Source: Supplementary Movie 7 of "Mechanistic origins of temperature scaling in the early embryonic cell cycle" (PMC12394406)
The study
The authors ask how the timing of the early embryonic cell cycle depends on temperature, using embryos of several cold-blooded species, cell-free Xenopus laevis egg extracts and mathematical models.

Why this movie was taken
Embryos are opaque, so cycling egg extract was enclosed in droplets in oil, loaded into glass tubes 100 µm high and placed under mineral oil on a stage heated at one side and cooled at the other. The gradient spans about 12 to 32 °C; which end is warm is not marked. The extract carries a Cdk1 FRET sensor, whose ratio rises when Cdk1 is activated and/or opposing phosphatases are inactivated. Colour shows FRET ratio, from dark blue (minimum) to yellow (maximum). Two rows, both labelled Control (untreated), are each made of side-by-side segments, probably separate tubes. The horizontal axis is position, 0 to 2.6 cm. 4x objective, stitched fields; clock 00:00 to 16:39 h; the paper gives 3 to 7 min between images. Scale bar 1 mm.

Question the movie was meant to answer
How does the Cdk1 sensor signal in individual droplets behave over time, and does this depend on position along the temperature gradient?

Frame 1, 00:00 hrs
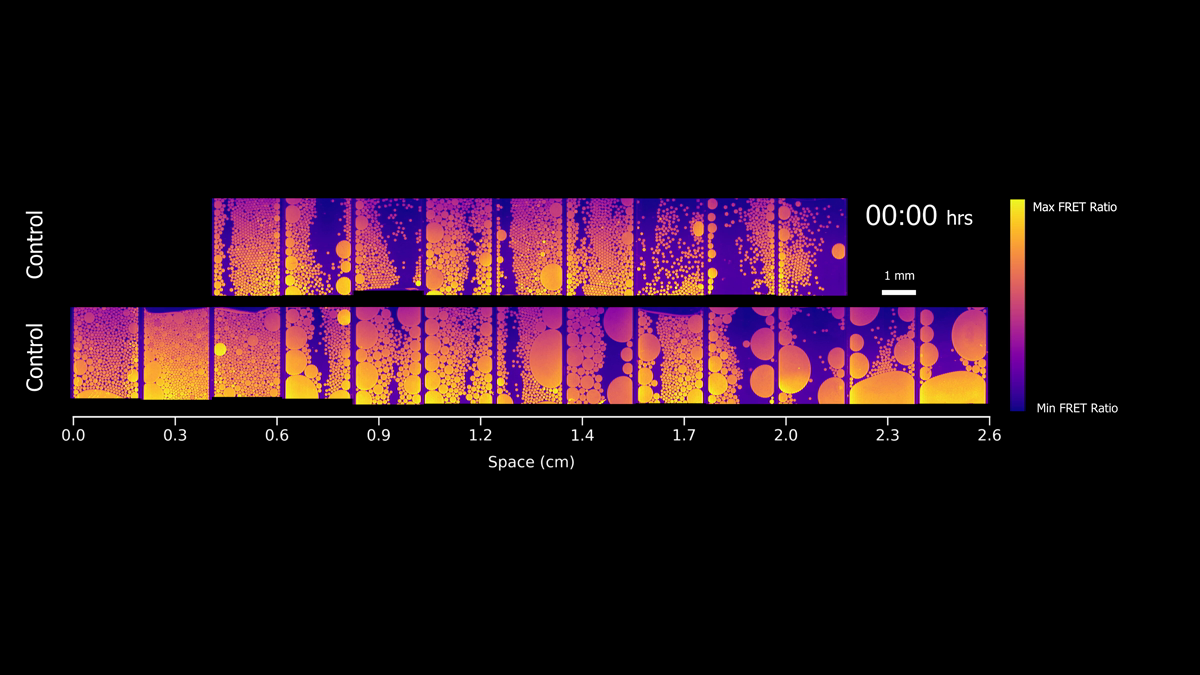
Each droplet is a sealed compartment of frog egg cytoplasm that can run the embryonic cell cycle without an embryo around it. In such extracts, newly made cyclin B binds Cdk1. Once enough has accumulated, Cdc25 activation and Wee1 inhibition switch Cdk1 on abruptly, while PP2A-B55 is inhibited. Active Cdk1 then turns on APC/C, which destroys cyclin and resets the clock. The FRET sensor reports the balance between Cdk1 and its opposing phosphatases, so each cycle should appear as a rise and fall. Oil separates the droplets, so each can keep its own time, and the gradient tests how temperature sets the pace of the whole network, whose reactions need not all speed up equally with warming.

At the start, most droplets, from tightly packed small ones to large flattened ones, report intermediate to high ratios. They are not all alike along the gradient: lower-row droplets at 0.2–0.4 cm, and small ones near 1.6–1.75 cm, stand above those in adjoining tubes. The extract may therefore already differ in phase with position, though one frame cannot show whether it is cycling. The ratio also climbs across the width of nearly every tube, at right angles to the temperature axis and in both rows, which suggests uneven imaging rather than graded Cdk1 activity. One larger droplet near 0.4 cm stands well above its neighbours, for reasons unclear.

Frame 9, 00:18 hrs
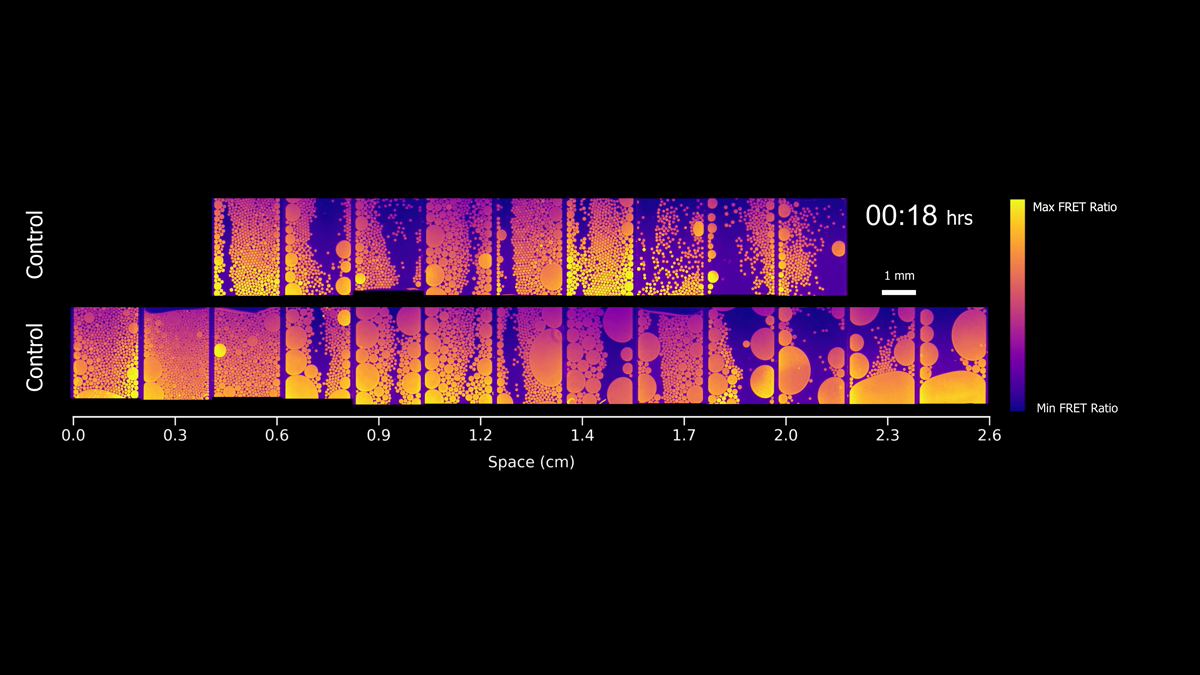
Droplets are turning their Cdk1 switch on and off, and most of the upper row does so almost together. Upper-row droplets from 0.4 to 1.4 cm reach high ratios within about 00:03–00:15, those at 1.0–1.2 cm first, and most fall soon after; the large droplet just below 1.4 cm is near maximum by 00:09 and has fallen by 00:18. This fits Cdk1 activation followed by exit, probably through APC/C-driven cyclin destruction and phosphatase recovery. The order then runs outward on both sides: droplets at the 0.4 cm edge, and the tube just beyond 1.4 cm, rise last and are still high at 00:18. Since oil separates the droplets, this ordered lag probably reflects independent clocks at graded phases rather than a signal passing between them, though neither the warm end nor the periods can be read yet.

Position alone does not set phase, because the two rows are at different stages: around 1.6 cm, lower-row droplets decline as those above rise. In the lower row an earlier round is finishing, with the 0.2–0.4 cm tube falling as the nearest edge of the tube below 0.2 cm brightens, which is again outward. The bright droplet near 0.4 cm stays high, so it may not be cycling.

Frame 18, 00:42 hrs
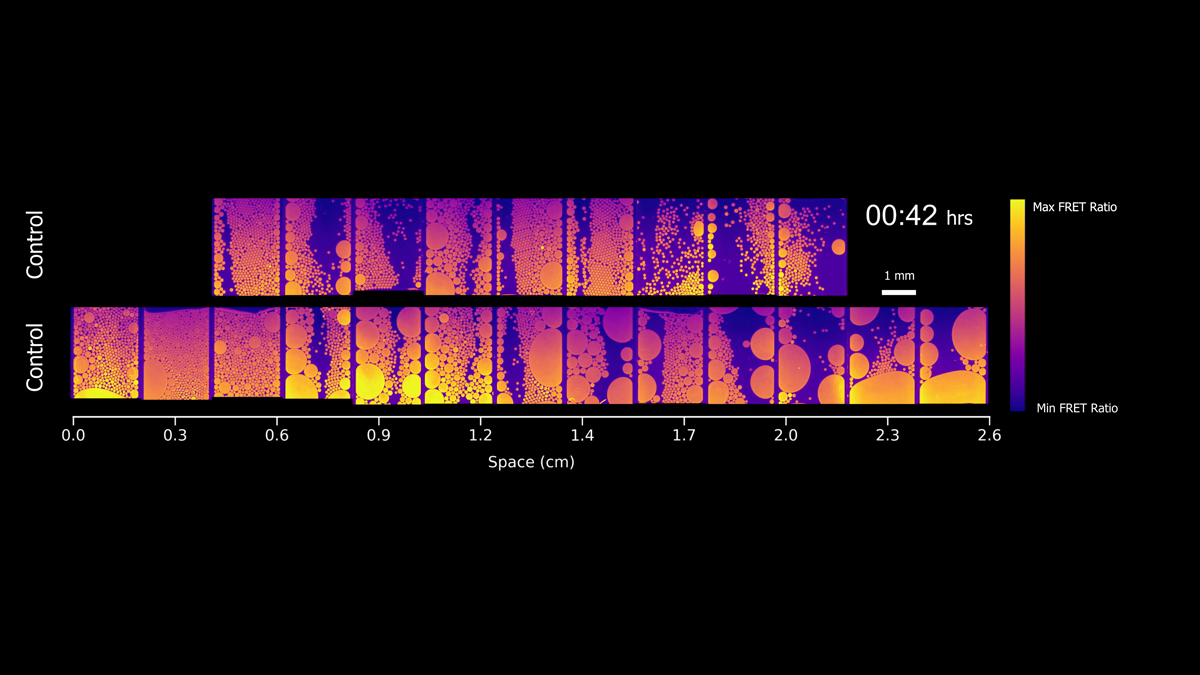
Cdk1 activation continues in sequence along the upper row, reaching progressively more distant droplets as those behind exit. The tube around 1.4–1.55 cm falls from near maximum, mostly by 00:33. Its neighbour brightens from about 00:24, and the larger droplets just beyond 1.75 cm are high by 00:30 and remain so at 00:42, when some near 2.0 cm are bright too. Oil and tube walls block exchange, and proteins would need days to diffuse such millimetre distances, so this strengthens the case for a phase wave among independent clocks. At the other end, lower-row activation runs the opposite way, from 0.2 cm toward 0 cm. If the clocks started together, the later droplets are probably slower, but a single direction of warming would not by itself slow both ends.

In the lower row, droplets at 0.8–1.2 cm climb, two large ones nearing maximum by 00:39, while small ones near 1.85 cm decline. Large droplets beyond 2.2 cm barely change, so they may be slow or arrested.

The bright lower-row droplet near 0.4 cm fell by 00:27, so my suggestion that it was not cycling is weakened: it has at least left its high state.

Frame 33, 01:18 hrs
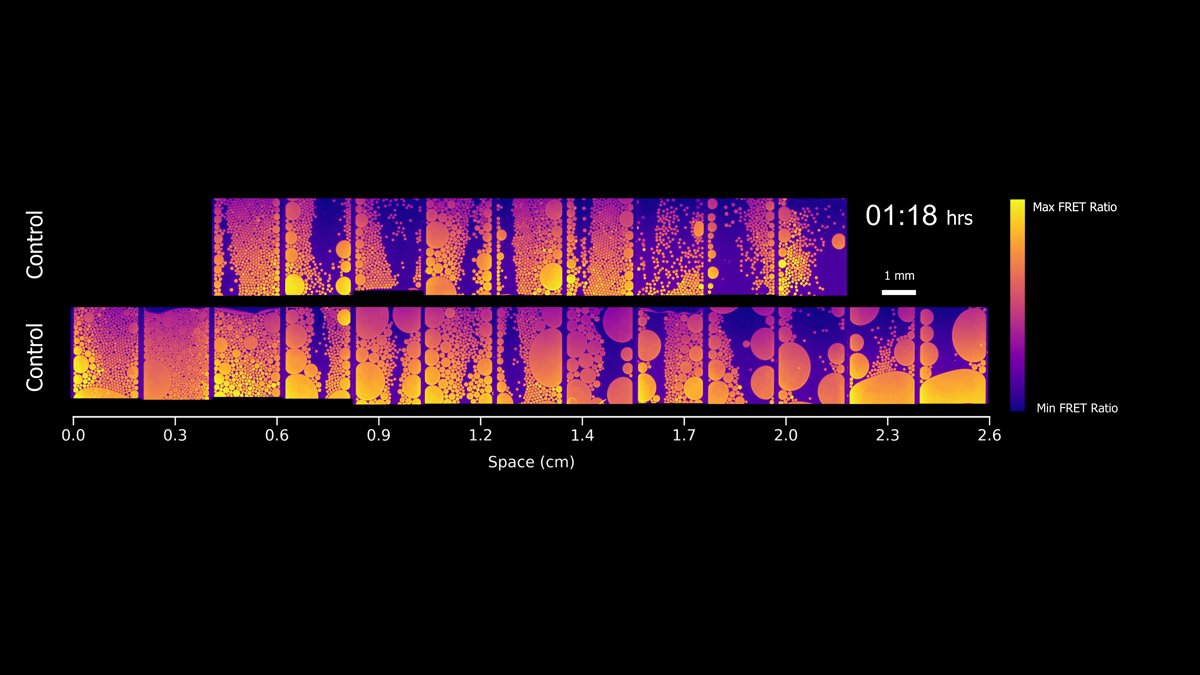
Cdk1 clocks are completing full cycles. The large upper-row droplet just below 1.4 cm, near maximum at 00:06–00:09, is high again by 01:15–01:18, a spacing of about 70 min. In the lower row, droplets at 0.8–1.2 cm peak around 00:48–00:54 and fall by about 01:06, consistent with APC/C clearing cyclin.

Lower-row activation spreads both ways from there: to 0.7 cm by about 00:54, 1.35 cm near 01:00, then 0.5 cm and 1.65 cm by 01:15. A two-sided order does not fit pace rising steadily with warmth; it could mean that the middle runs fastest, with cooling slowing one side and heat stress the other, or that the extracts started unevenly. The upper row's earlier round, first at 1.0–1.2 cm, had its origin at nearly the same place, which favours the first.

Droplets at the upper end of the 0.8–1.0 cm lower tube appear to fuse by 01:15, so the oil barrier is not absolute and fused cytoplasms would share one phase. Droplets beyond 2.2 cm still barely change.

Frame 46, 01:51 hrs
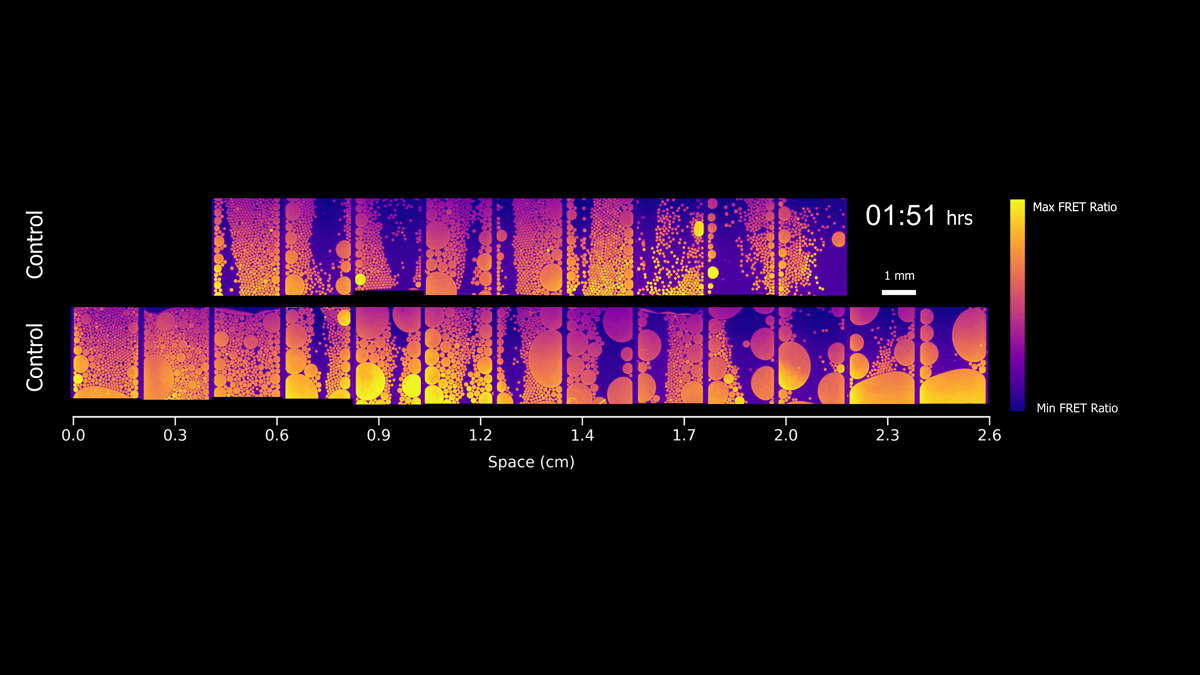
The Cdk1 clocks are entering another round, and both rows keep the two-sided order. In the lower row, droplets at 0.8–1.2 cm rise again, some nearing maximum by 01:45–01:51. Activation also moves toward lower positions: droplets at 0.4–0.6 cm exit by 01:30 as those at 0.2–0.4 cm rise, nearer side first. In the upper row it runs from 0.65 to the 0.4 cm edge, and from 1.4 cm out to about 1.75 cm. This favours a mid-gradient pace optimum over uneven starts.

The 1.4–1.55 cm upper tube peaks around 01:36–01:42, roughly 80 min after its last peak, against about 70 min just below 1.4 cm. Lengthening lags are what independent clocks of differing period would produce.

Temperature is not the only influence: one larger droplet near 0.43 cm stays high until about 01:42, after smaller neighbours exit, perhaps reflecting size or contents. Beyond 2.2 cm, no clear cycle appears.

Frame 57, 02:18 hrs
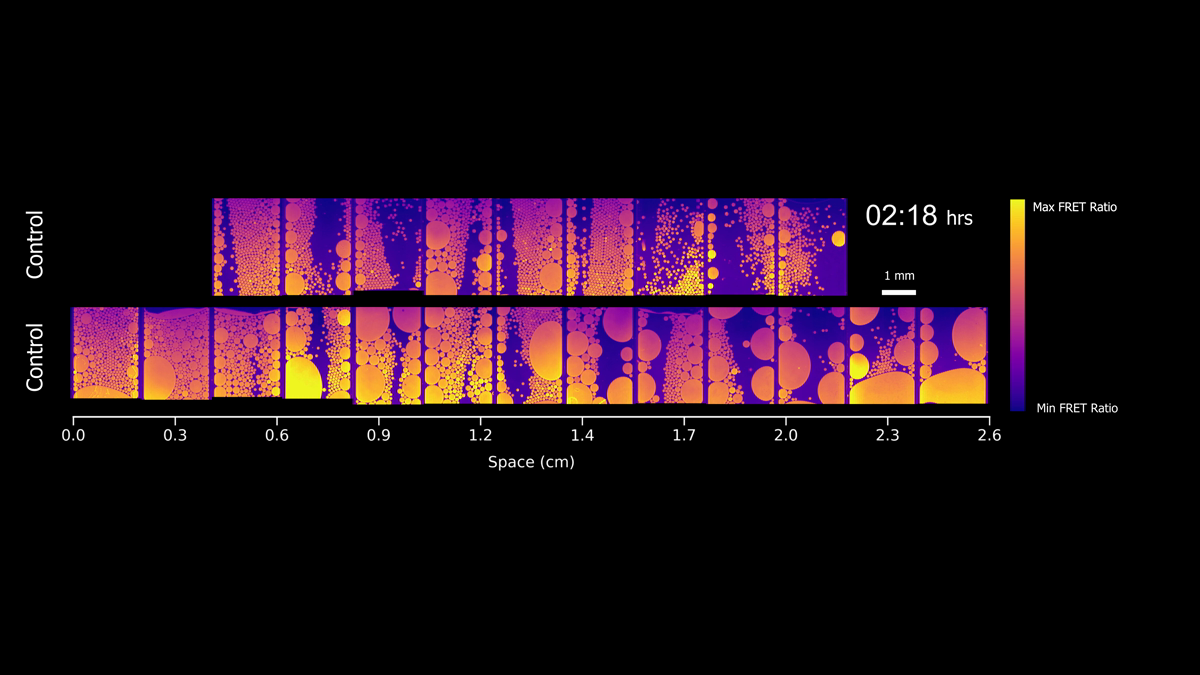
The Cdk1 clocks finish another outward round. In the lower row, droplets at 0.8–1.0 cm peak near 01:57, those at 1.05–1.2 cm by about 02:06, and those at 0.65–0.8 cm after 02:09, as the inner ones exit. The two central tubes peaked together near 00:48, so this round is roughly 70–75 min. The lag at 0.65–0.8 cm has also grown, as independent clocks with longer periods away from the middle would show.

In the upper row, the droplet just below 1.4 cm pulses again near 02:03, more weakly and only about 48 min after its last peak, so individual clocks can fire early. Most of its small neighbours hardly change; they peaked only around 01:30, so they are probably out of phase rather than failing. The 1.55–1.75 cm tube exits gradually.

Droplets near 0.65 cm appear to fuse by 02:15, and the merged droplet is near maximum. One droplet just beyond 2.2 cm in the lower row switches on from about 02:06, its scale-facing edge first and its whole width by 02:21, so that end is not uniformly arrested, as I suggested it might be.

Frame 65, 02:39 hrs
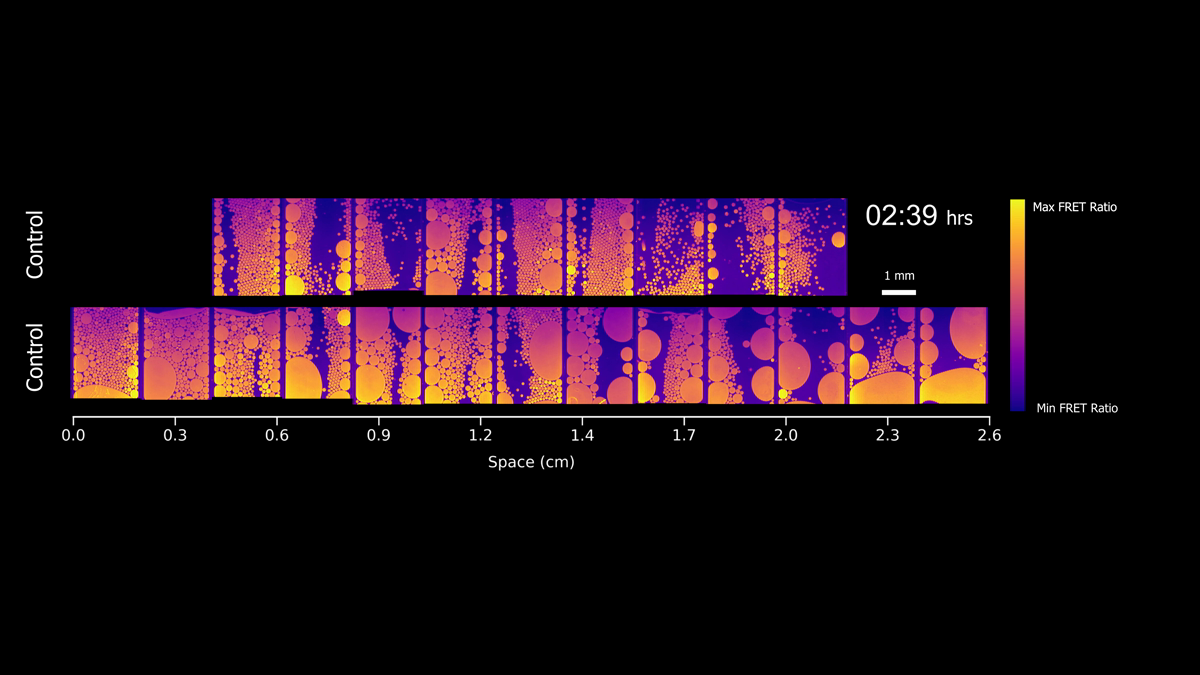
Cdk1 clocks away from the centre of the gradient are now falling rounds behind. In the lower row, droplets nearest 0.2 cm brighten while those at 0.5–0.6 cm also rise and the tube between stays low, probably two successive outward rounds at once, as expected when independent periods lengthen away from the middle.

On the other side, the large lower-row droplet near 1.35 cm leaves its high state between 02:21 and 02:30. At 02:27 its inner side is low and its outer side still high, so a single cytoplasm also exits in order. Either a temperature-graded phase or diffusion-coupled Cdk1 activity could cause this; about a millimetre within minutes is faster than the roughly 60 µm/min of mitotic trigger waves in other extracts (PMC7755385), favouring the former.

Position is not everything: of two similar stacked upper-row droplets near 1.2 cm, one has left its high state by about 02:18 and the other peaks only near 02:30, some 20 min apart. Just beyond 2.2 cm, the droplet that switched on from about 02:06 exits by about 02:42. That cytoplasm can therefore fire and leave the high state; whether it will repeat is not yet shown.

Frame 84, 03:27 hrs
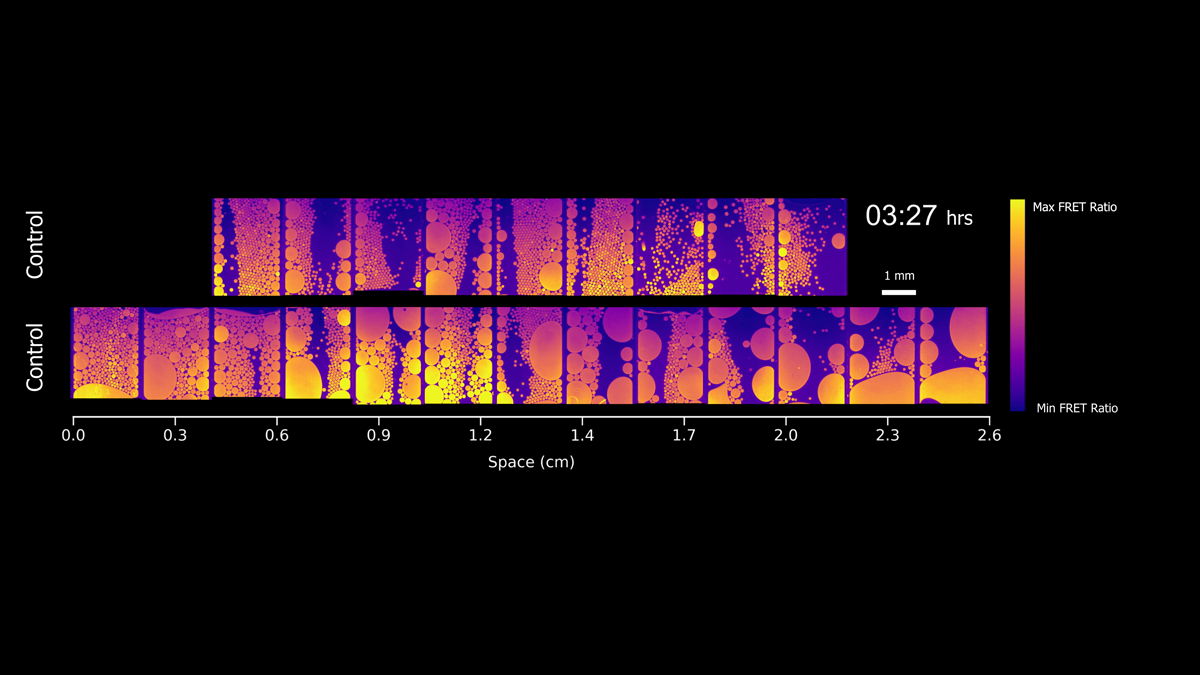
Cdk1 clocks are starting another outward round, and in the middle the rounds are getting longer. In the lower row, droplets at 0.8–1.0 cm brighten from about 03:03 and are near maximum by 03:18–03:27, at least 80 min after their 01:57 peak, against about 70 min before. Extract periods commonly lengthen as cycles accumulate, probably through energy depletion, so time as well as temperature sets the pace.

In the upper row, activation crosses 0.6 to 0.4 cm from 02:45 to about 03:18, with exit following behind. That is roughly 60 µm/min, similar to mitotic trigger waves in continuous extract, but oil separates these droplets, so a phase gradient remains likelier. The lower row's two overlapping rounds continue: droplets at 0.4–0.6 cm exit by 03:12 while activation moves from 0.2 cm toward 0 cm.

One droplet near 0.8 cm in the lower row stays near maximum throughout as neighbours change, possibly an M-phase-like arrest from failed cyclin destruction.

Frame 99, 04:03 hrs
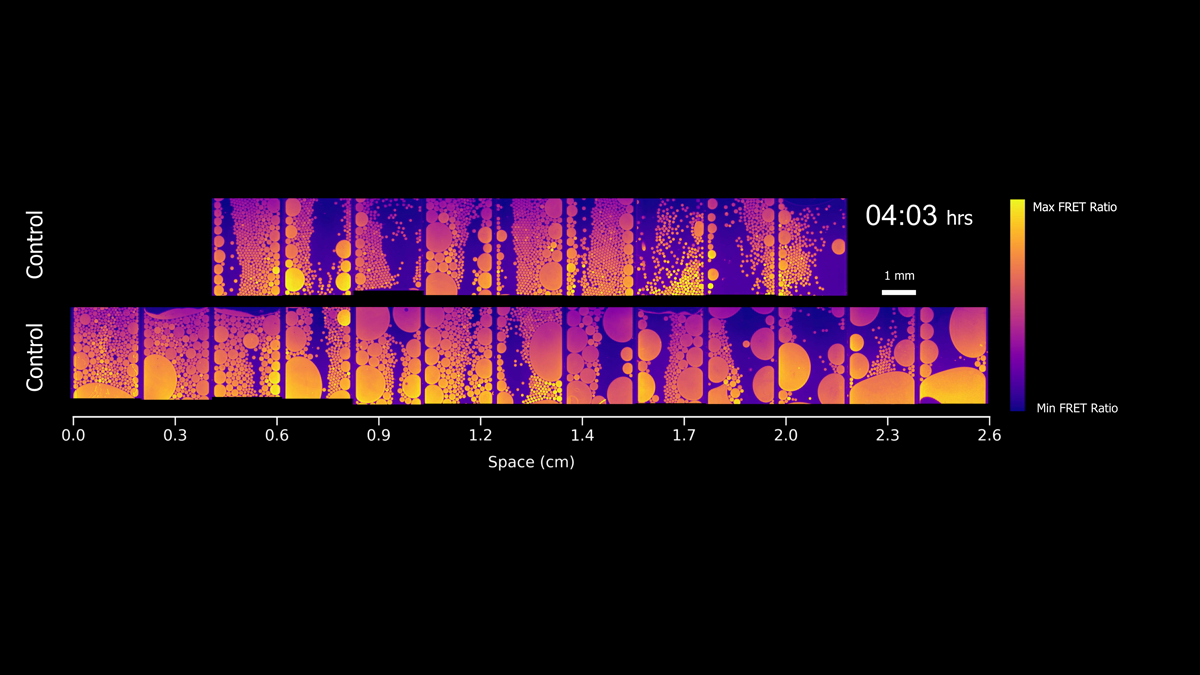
The Cdk1 clocks carry this round outward, and compartment size now visibly affects timing. In the lower row, larger droplets at 0.8–1.2 cm mostly leave the high state by 03:33, while many small ones beside them stay near maximum until about 03:39–03:45, a lag of roughly 10 min that was only a few minutes in the first round. Likewise, small droplets beside the large one near 1.35 cm are still high at 04:00, after it has exited. Position is nearly shared, so smaller compartments probably run slower, as reported for other extract droplets (PMC5922972), through volume-dependent partitioning or oil-surface effects.

That large droplet activates by 03:39 and is half-exited at 03:51, inner side first, about 84 min after its similar half-exit at 02:27. The repeated direction supports an imposed phase gradient, though coupling by diffusion could contribute.

Activation then reaches droplets near 1.6 cm by 04:00 and, on the other side, those at 0.6 cm as the 0.65 cm droplet falls. Just beyond 2.2 cm, a lower-row droplet rises from about 03:39 and peaks near 03:48. It is a smaller neighbour of the one that pulsed from 02:06, which does not fire again, so no period can be read there and some of these cytoplasms wait hours before firing.

